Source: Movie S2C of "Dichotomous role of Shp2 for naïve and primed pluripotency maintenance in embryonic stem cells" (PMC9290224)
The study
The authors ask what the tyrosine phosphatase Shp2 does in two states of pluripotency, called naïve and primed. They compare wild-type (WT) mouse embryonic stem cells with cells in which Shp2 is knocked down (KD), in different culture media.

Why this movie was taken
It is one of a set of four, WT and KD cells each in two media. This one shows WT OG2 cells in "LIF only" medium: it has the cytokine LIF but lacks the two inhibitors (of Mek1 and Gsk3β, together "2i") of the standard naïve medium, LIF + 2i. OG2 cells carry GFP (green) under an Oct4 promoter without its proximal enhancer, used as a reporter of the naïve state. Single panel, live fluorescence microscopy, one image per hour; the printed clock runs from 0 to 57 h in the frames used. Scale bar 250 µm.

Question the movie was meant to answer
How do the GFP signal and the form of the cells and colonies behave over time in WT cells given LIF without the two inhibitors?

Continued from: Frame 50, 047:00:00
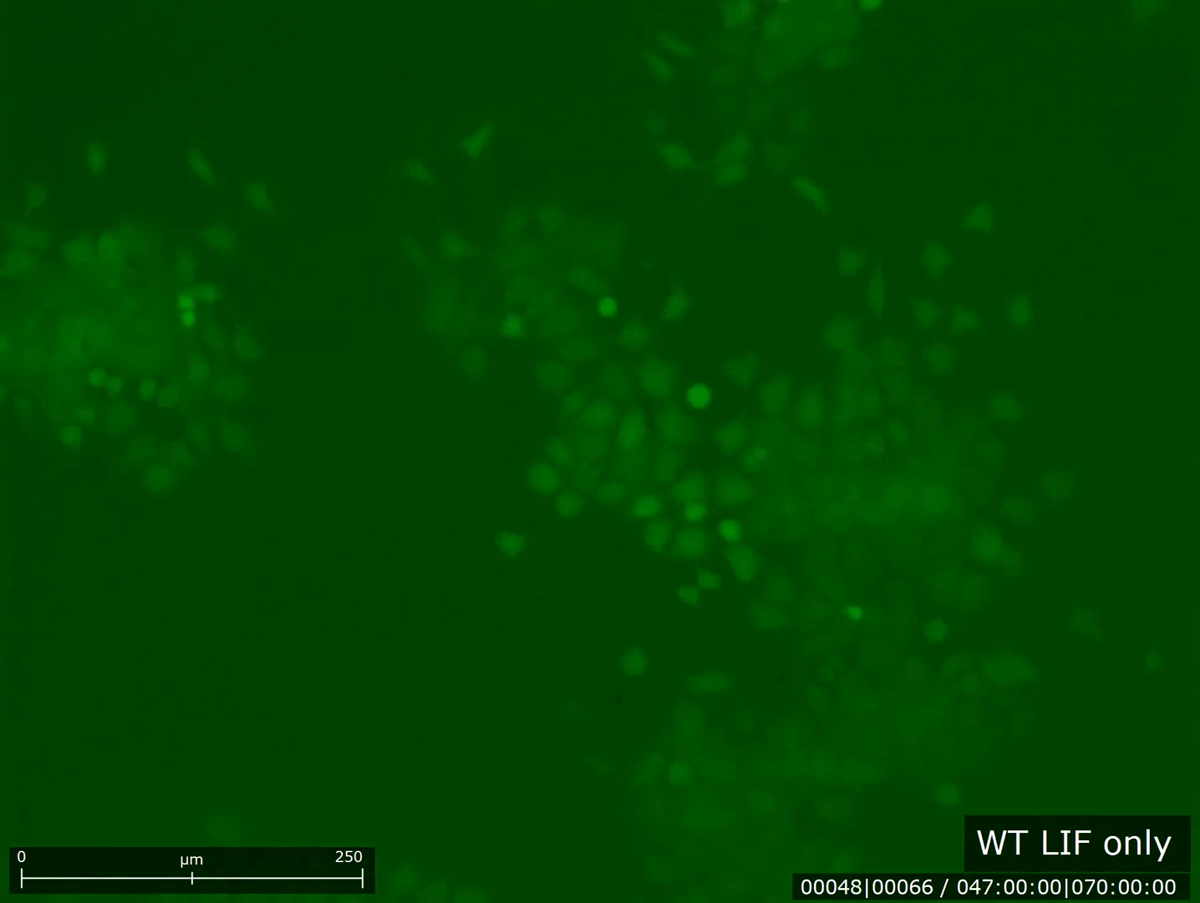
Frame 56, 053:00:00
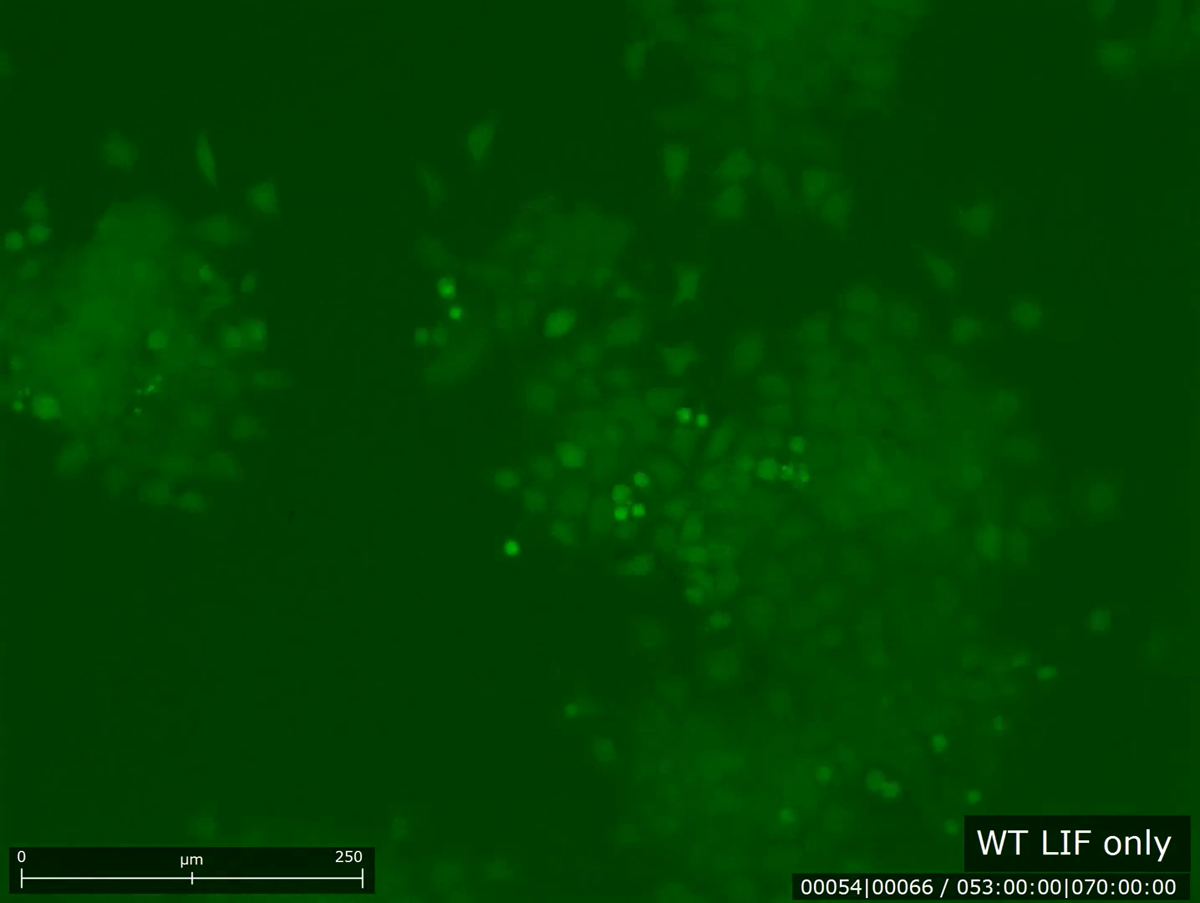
The central lineage is in a fourth, less synchronous round of division, about 13 h after its third began, so LIF alone still supports rapid cycling. A fresh pair appears at 48 h, several spheres and small pairs follow at 49–50 h, and most re-flatten as smaller, more crowded cells. Above background the central cells remain about one and a half times as bright as the right-hand sheet, and neither has faded since 47 h, so reporter output is keeping up with division.

Death is probably rising alongside division. The isolated cell below the centre rounds at 49 h, then shrinks into an intense sphere and yields no daughters by 53 h. At the open group's edge, a ragged bright body persists from 49 h and is two bodies by 53 h, while speckled fragments appear inside the left colony; both suggest apoptosis. One central bright pair also stays rounded from 51 h, unusually long for new daughters.

The left colony barely widens despite local divisions, while its total GFP rises by about a fifth and its centre becomes a diffuse glow, so cells may be piling up there.

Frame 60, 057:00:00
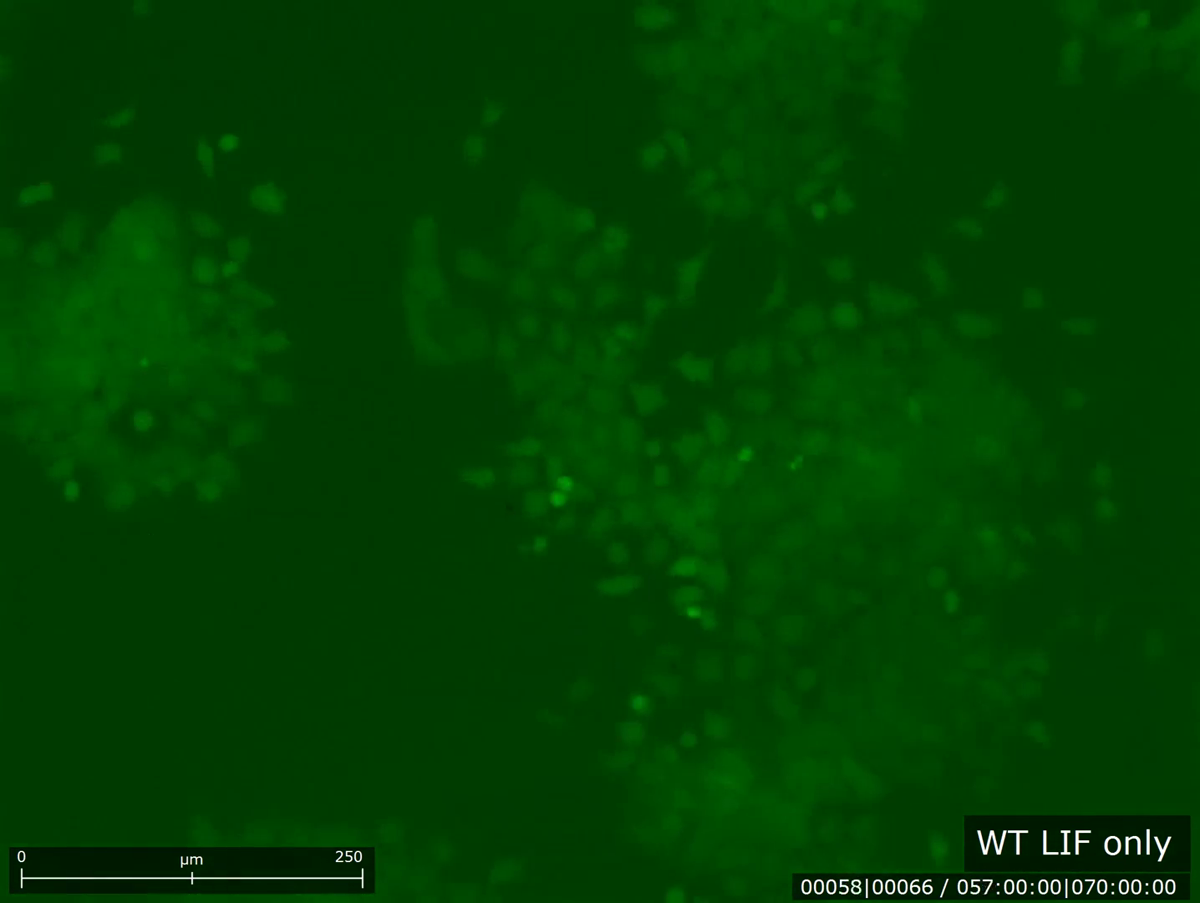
The culture is now balancing continued proliferation against visible cell death. The strongest case for apoptosis so far is at the border of the central and right-hand groups, where a small cluster breaks into several tiny bright bodies by 54–55 h and only a speck or two remains at 57 h, fitting fragmentation and clearance, perhaps by neighbours. The isolated intense sphere below the centre also disappears by 55 h, leaving only faint specks and no daughters, so it probably died.

Division continues nearby. A smooth sphere below the top group at 56 h gives way to two flatter cells at 57 h. Above the left colony, two migrants round up together at 55 h and each is replaced by two cells by 56 h, while a third outlying cell also becomes two; they belong to the sister lineages that divided at 44–46 h, so these dispersed cells are still cycling in about 10–11 h.

The open group's two bright bodies vanish by 54 h, so live daughters re-flattening is as possible as the death I favoured. A smooth, dim crescent without resolved cells lies there; very thin, spread cells could explain it.

The left colony keeps its glowing centre within a loose fringe, supporting local piling-up. GFP persists throughout: above background, no group's cells have lost signal to any great extent since 53 h.

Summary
In these wild-type cells, LIF–Stat3 signalling is known to support naïve self-renewal, while Erk, which Shp2 helps activate, favours exit; without 2i, neither Mek1 nor Gsk3β is inhibited. The movie shows the resulting behaviour, not the signalling. At 0 h the cells are sparse, in small reporter-positive units. Most clusters flatten and loosen within 2–5 h, probably as substrate adhesion gains on cell–cell cohesion. The left colony flattens from 7 h but stays a cohesive patch until its cells separate at about 18–20 h.

Proliferation continues throughout. The central lineage divides at about 8–9, 20–23, 35–37 and 48–50 h, a cycle of roughly 13 h that grows less synchronous. Others differ: the top group stays at four cells from 12 to 26 h before dividing. Mitotic cells round, brighten as their GFP becomes thicker, then re-flatten, and many daughters move apart. By 37 h the right-hand groups form a nearly continuous sheet, and by 57 h the central, open and lower groups have largely joined it. The left colony remains separate, with a diffuse, probably thickened centre. Probable deaths appear alongside division from about 42 h.

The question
The movie answers the question clearly for form and well for population GFP. In LIF alone, wild-type cells mostly form flat, loose-edged colonies with angular or spindle-shaped migrants, rather than compact domes (12, 25, 37 and 57 h); the left colony is a partial exception. In the paper's companion movies, wild-type cells in LIF + 2i and knockdown cells in LIF alone keep more compact, better-bounded colonies, which fits a need for Shp2 and for unblocked signalling in this spreading. In other work, ES cells that spread after 2i and LIF withdrawal had less Nanog and more Otx2 than round ones (PMC7875115), so spreading may mark early exit, though that medium lacked LIF too.

GFP remains in every group to 57 h. Cells look progressively dimmer partly because the medium's background falls, jumps at 24 h (probably fresh medium) and falls again. Above background, signal per cell-covered area drops to under half by 12 h, mostly by flattening, then holds and rises slightly, while total GFP grows about twelvefold as cells multiply. The reporter is thus sustained, at levels that differ between groups; the lower-right cells carry about half the central signal. A modest fall per cell in the first 12 h, and GFP-negative cells, cannot be excluded. A long-lived reporter need not report every step of naïve exit.

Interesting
1. Relatives divide in waves that gradually blur, and groups differ in pace: about 12–13 h in the central lineage, more than 15 h in the top group before 27 h. Inherited cell-cycle timing could explain this, with small differences accumulating. I am fairly confident of the first waves, less of later ones. Nuclear-marker lineage tracking with a FUCCI reporter, imaged every 5–10 minutes, would test it.

2. Cells leave groups, migrate and still divide: spindles near the top group at 32–37 h divide by 41–42 h, and two sisters born above the left colony at 33 h walk about 115 µm apart, then divide at 45–46 h, with their descendants dividing at 55–56 h. The spindles gain GFP between divisions. Dispersal therefore need not mean cell-cycle exit or reporter loss, and could reflect early loosening of naïve cohesion. I am confident of the behaviour, not the state. Live Erk and E-cadherin reporters, then staining of tracked cells for Nanog, Klf4 and Otx2, would test this.

3. Some cells stay rounded for hours, then shrink to specks or vanish without obvious daughters (35–42 h and 49–55 h). Mitotic arrest and death, or elimination of less fit cells, could explain this. I am moderately confident of loss, unsure of cause. A histone marker with a caspase-3 reporter, plus low-light controls for phototoxicity, would distinguish these.

